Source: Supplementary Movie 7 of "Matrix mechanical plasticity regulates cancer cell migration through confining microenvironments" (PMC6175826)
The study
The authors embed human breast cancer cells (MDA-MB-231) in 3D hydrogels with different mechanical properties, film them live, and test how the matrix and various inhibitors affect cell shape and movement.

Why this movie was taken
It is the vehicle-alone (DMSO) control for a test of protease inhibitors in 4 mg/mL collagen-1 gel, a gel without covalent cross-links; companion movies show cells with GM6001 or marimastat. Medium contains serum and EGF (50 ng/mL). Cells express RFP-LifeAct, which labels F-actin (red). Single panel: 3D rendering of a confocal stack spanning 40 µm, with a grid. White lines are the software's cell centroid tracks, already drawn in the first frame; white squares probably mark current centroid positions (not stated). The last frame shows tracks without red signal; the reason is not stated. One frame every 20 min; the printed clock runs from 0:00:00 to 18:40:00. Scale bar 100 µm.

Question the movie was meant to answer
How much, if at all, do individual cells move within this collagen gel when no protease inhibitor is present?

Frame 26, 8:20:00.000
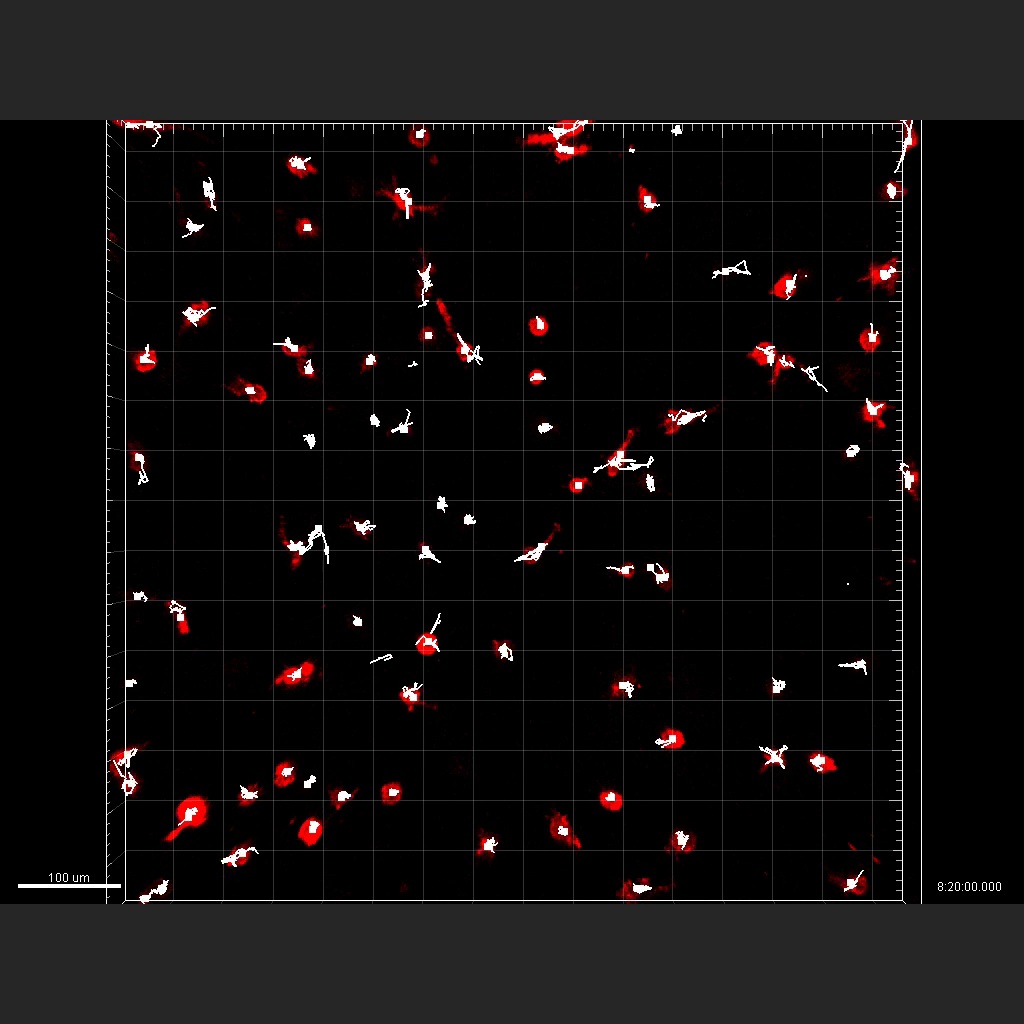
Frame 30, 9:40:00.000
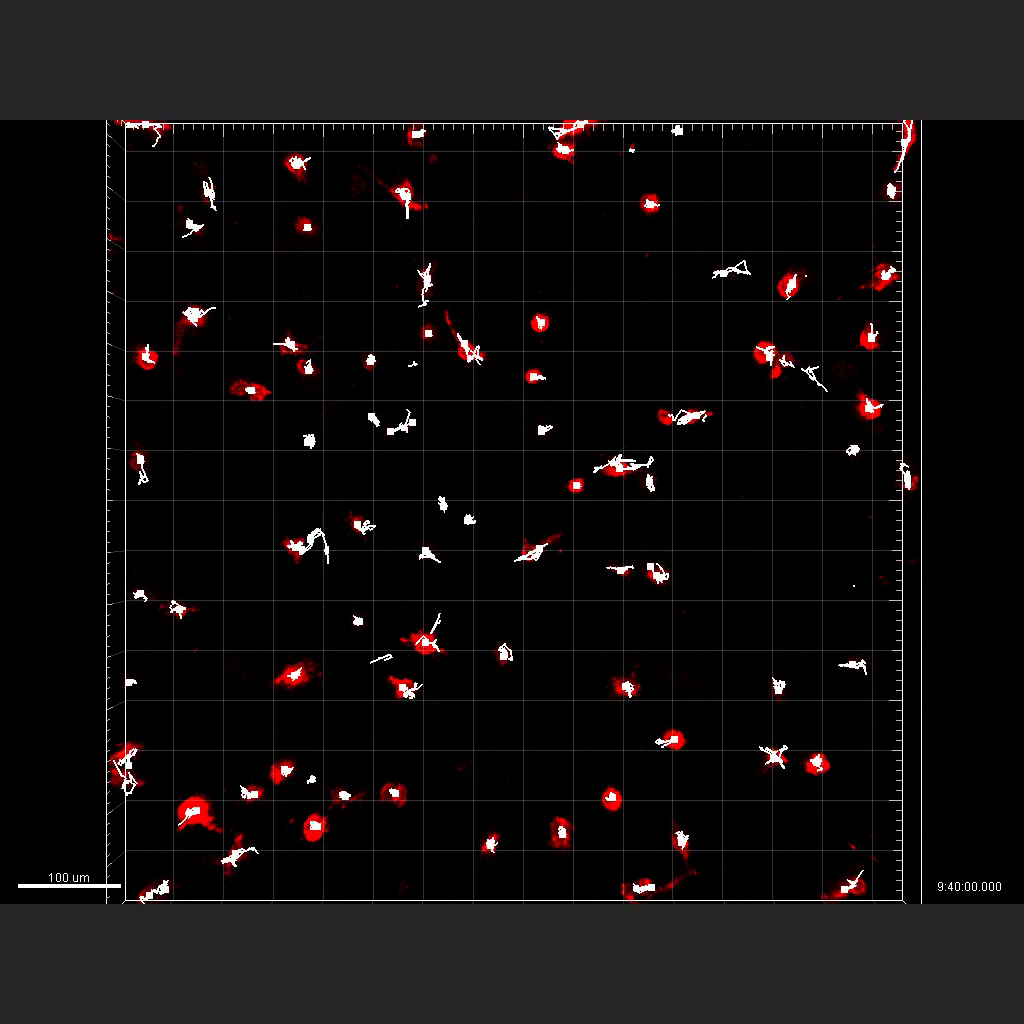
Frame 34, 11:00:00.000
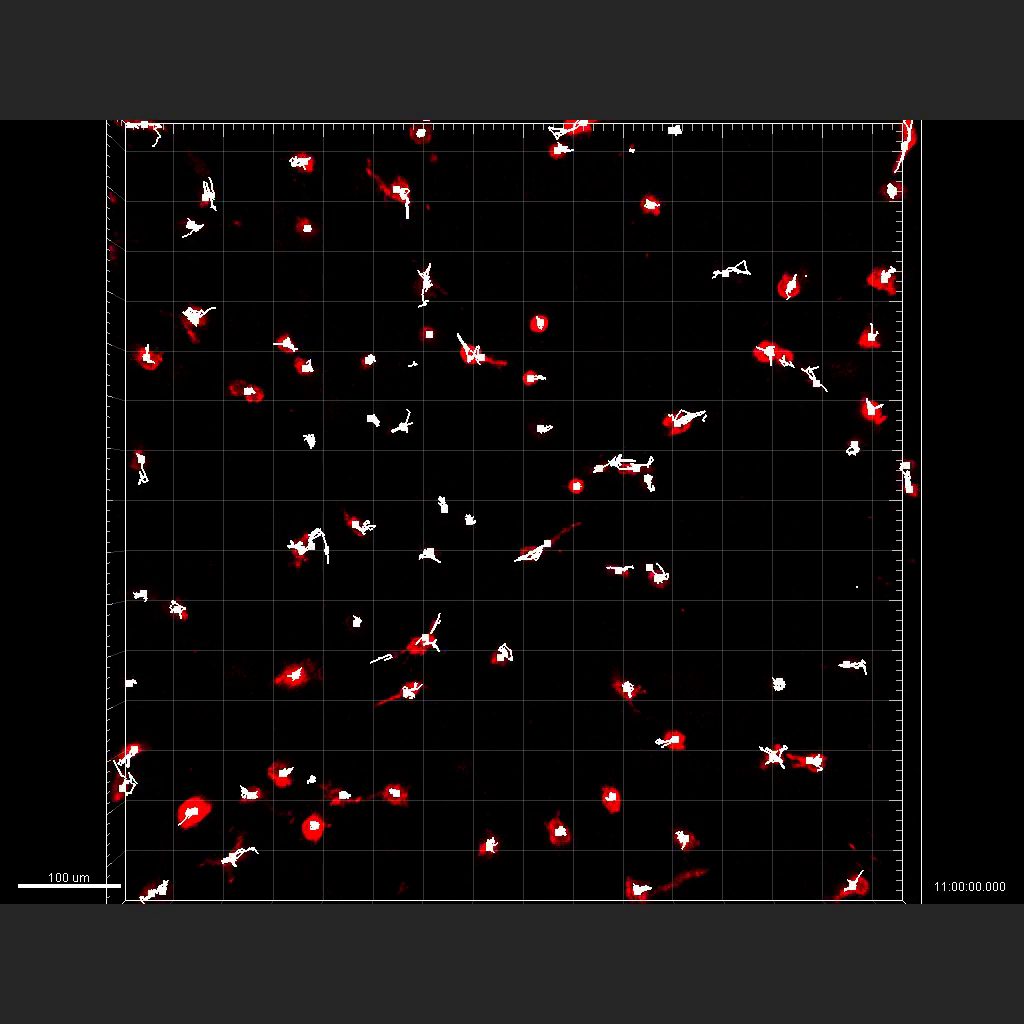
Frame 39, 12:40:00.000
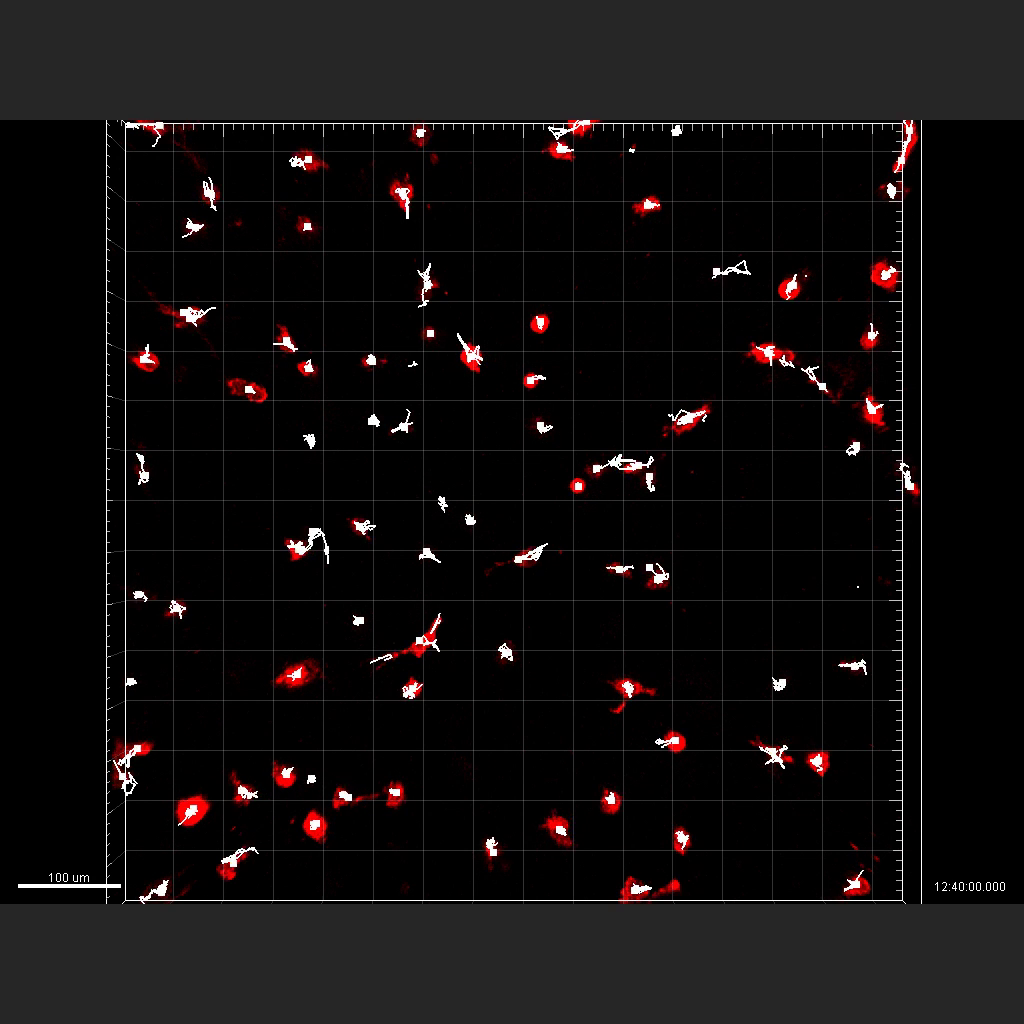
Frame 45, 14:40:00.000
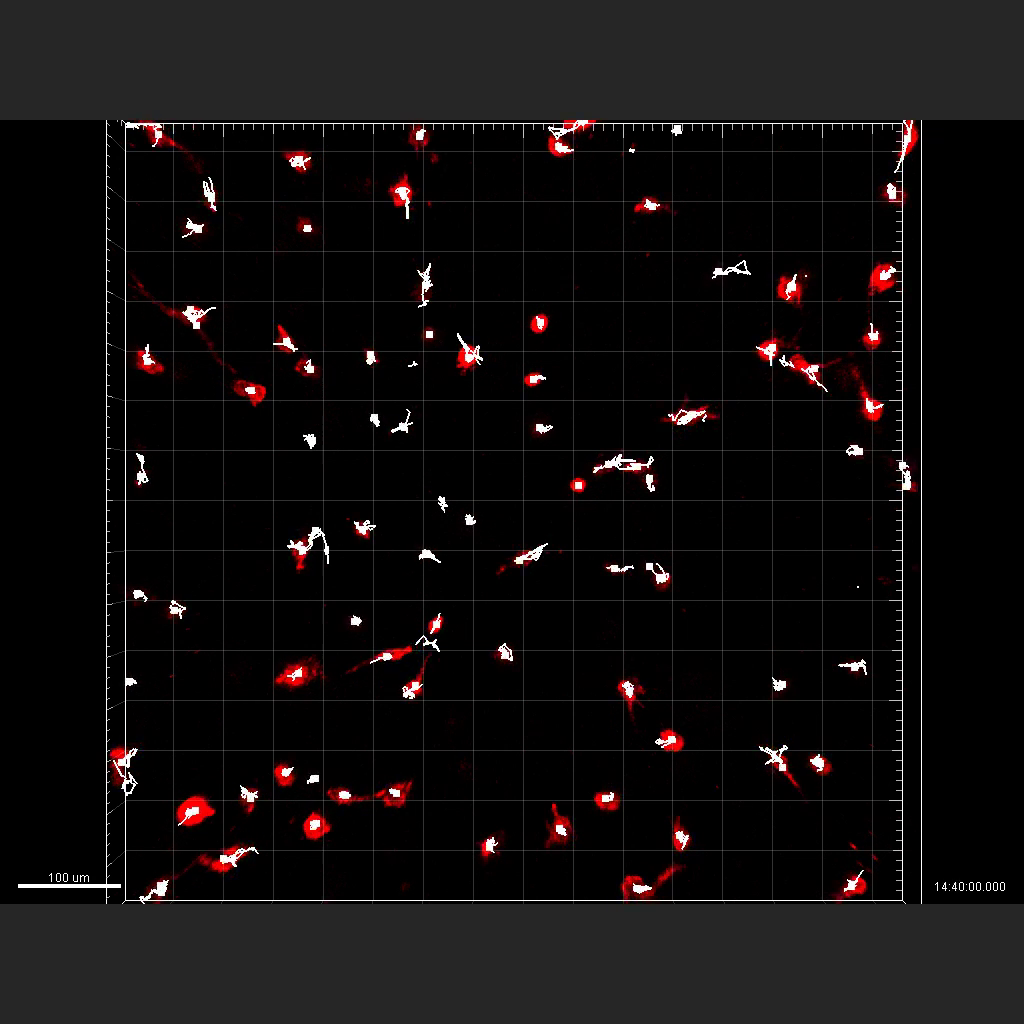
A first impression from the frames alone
One central cell rounds, broadens, stretches and becomes two bodies that leave the site in opposite directions. Seen: a smooth round LifeAct mass (8:00-8:20) becomes broad and ragged (9:20-10:00), stretches at both ends (10:40-12:40) and resolves into two bodies by 13:20. They leave the original site empty and do not rejoin by 18:20. After parting, the left body keeps an actin-rich mass near the vacated site with a thin process pointing away, and it hardly advances further. Inference: this could be a division whose daughters part slowly along one axis, or two overlapping cells pulling apart. If it is a division, parting daughters would supply much of the clear relocation in this control, and tracks would count division as migration.

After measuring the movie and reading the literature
One cancer cell probably divides and daughters part
In a collagen gel one breast cancer cell pulls in its arms, turns round for under an hour or so, spreads again, and some four to five hours later is two cells that move apart, most likely an ordinary cell division, which the tracking software drew as three separate tracks rather than one long migration.

What cannot be tested. This movie has no chromatin marker and no z-stack, so division is an inference from shape in one cell.

What is seen. A cell in the centre of the vehicle control behaves for seven hours as one protrusive cell. At 8:00-8:20 it has no long process and is a smooth bright disc about 20 um across. A dimmer bulge follows at 8:40, then a ragged outline, then stretching at both ends. No second marker is found on it before 12:00. By eye the bodies are apart by 13:20; in my segmentation, by 14:00. Their centres are 38 um apart then and 63 um at 18:20. The first reader's description holds with two corrections: the departure directions differ by about 137 degrees, and the left body does advance, about 19 um, while the right moves about 7 um.

What it probably is. MDA-MB-231 cells are known to divide in collagen in round or elongated modes. Loss of processes, brief rounding and replacement of one cell by two fit that. I put division at about 65%. The four to five hours before parting is too long for cytokinesis, so I infer daughters that re-spread in contact and then crawl apart. The main rival, at about 30%, is a second cell at another depth. The dim bulge fits it, area is not well conserved (290 to 441 px), and Movie 12 shows such a neighbour fading in. Against it are the clean single disc and the late second marker.

Does division count as migration? For this one event, the overlay has three disconnected lines, so the parting jump belongs to none. Their spans rank 20, 25 and 28 of 73, so they do not supply much of the relocation. One measurement goes the other way: the parent's 2D start-to-end shift is 14.8 um, just over the paper's 14 um rule, and nearly all of it arose after rounding began (about 2 um at frame 23). So splitting could tip one parent track into the motile class. The daughters, at 5.5 and 11.5 um, fall below. Depth and published inclusion are unknown.

Elsewhere. A search that recovered this event found 0 clear equals in 2 movies, GM6001 and marimastat, and 1 unclear candidate in Movie 7. One event against none says nothing about inhibitors.

Novelty. I found nothing on division in tracking in the source text, supplement or review file, nor in Supp. Figs 4 and 6. Division in collagen is published, and dispersal of newborn daughters after a pause is described in embryonic skin. This is an ordinary event, modestly useful as a tracking caution.

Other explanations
1) Two overlapping cells at different depths pulling apart (about 30%). FOR: projection of a 40 um stack; dimmer frame-27 bulge; in Movie 12 an out-of-depth neighbour does fade in beside a bright cell; area rises after rounding. AGAINST: one clean circle of single-cell size in frames 25-26, no second marker before frame 37, no second outline earlier. 2) One cell shedding a large fragment (about 3%). AGAINST: both parts are bulky, persist about 5 h and extend processes. 3) Tracking or display artefact (about 2%). AGAINST: the split is in the red signal. 4) Division counted as migration: not for the parting jump in this 1 event (3 disconnected lines), but possible for the parent at the threshold (14.8 versus 14 um). Its general size is untested.

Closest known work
Nearest: PMC4872764 (opened, passages read): MDA-MB-231 and HT1080 divide in 3D collagen in round or elongated modes. Same cell line and matrix type; it has chromatin and this movie does not; I saw no passage on late parting. PMC7887597 (opened, passages): mitotic elongation and pushing by breast cancer cells in 1-5 mg/mL collagen, also with protease inhibitors; covers mitosis, not dispersal hours later. PMC10553821 (opened, passages): newborn embryonic skin mesenchymal cells separate, often pause, then migrate fast for 180 min; closest to the late parting, but other cells and faster. PMC5997297 (opened, passages): FUCCI MDA-MB-231 in collagen; no cell cycle effect on speed or persistence in random migration. Left as new: at most the 4-5 h delay before parting, in one cell.

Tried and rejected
Search for round blobs becoming two in Movies 7, 8, 9 recovered the target; montages showed most other hits were neighbours passing or flickering thresholds. Search for new markers beside cells recovered both target bodies (frames 37, 40); other births were mostly faint cells crossing threshold, neighbours or moving cells. Close-ups in Movie 7: (687,419) looks like two interacting neighbours; (613,467) is a possible but unclear division. Integrated red in a fixed crop rises from 60,560 to 114,087 between frames 26 and 30, which would speak against conservation, but the crop includes the lower neighbour, so it is not usable. Movie 12 doublet: a dim neighbour brightening. The track span is looser than the paper's displacement (52 of 73 spans exceed 14 um, against a published motile fraction near 0.2), and touching lines merge, so ranks are approximate. Division rates per inhibitor condition not attempted.

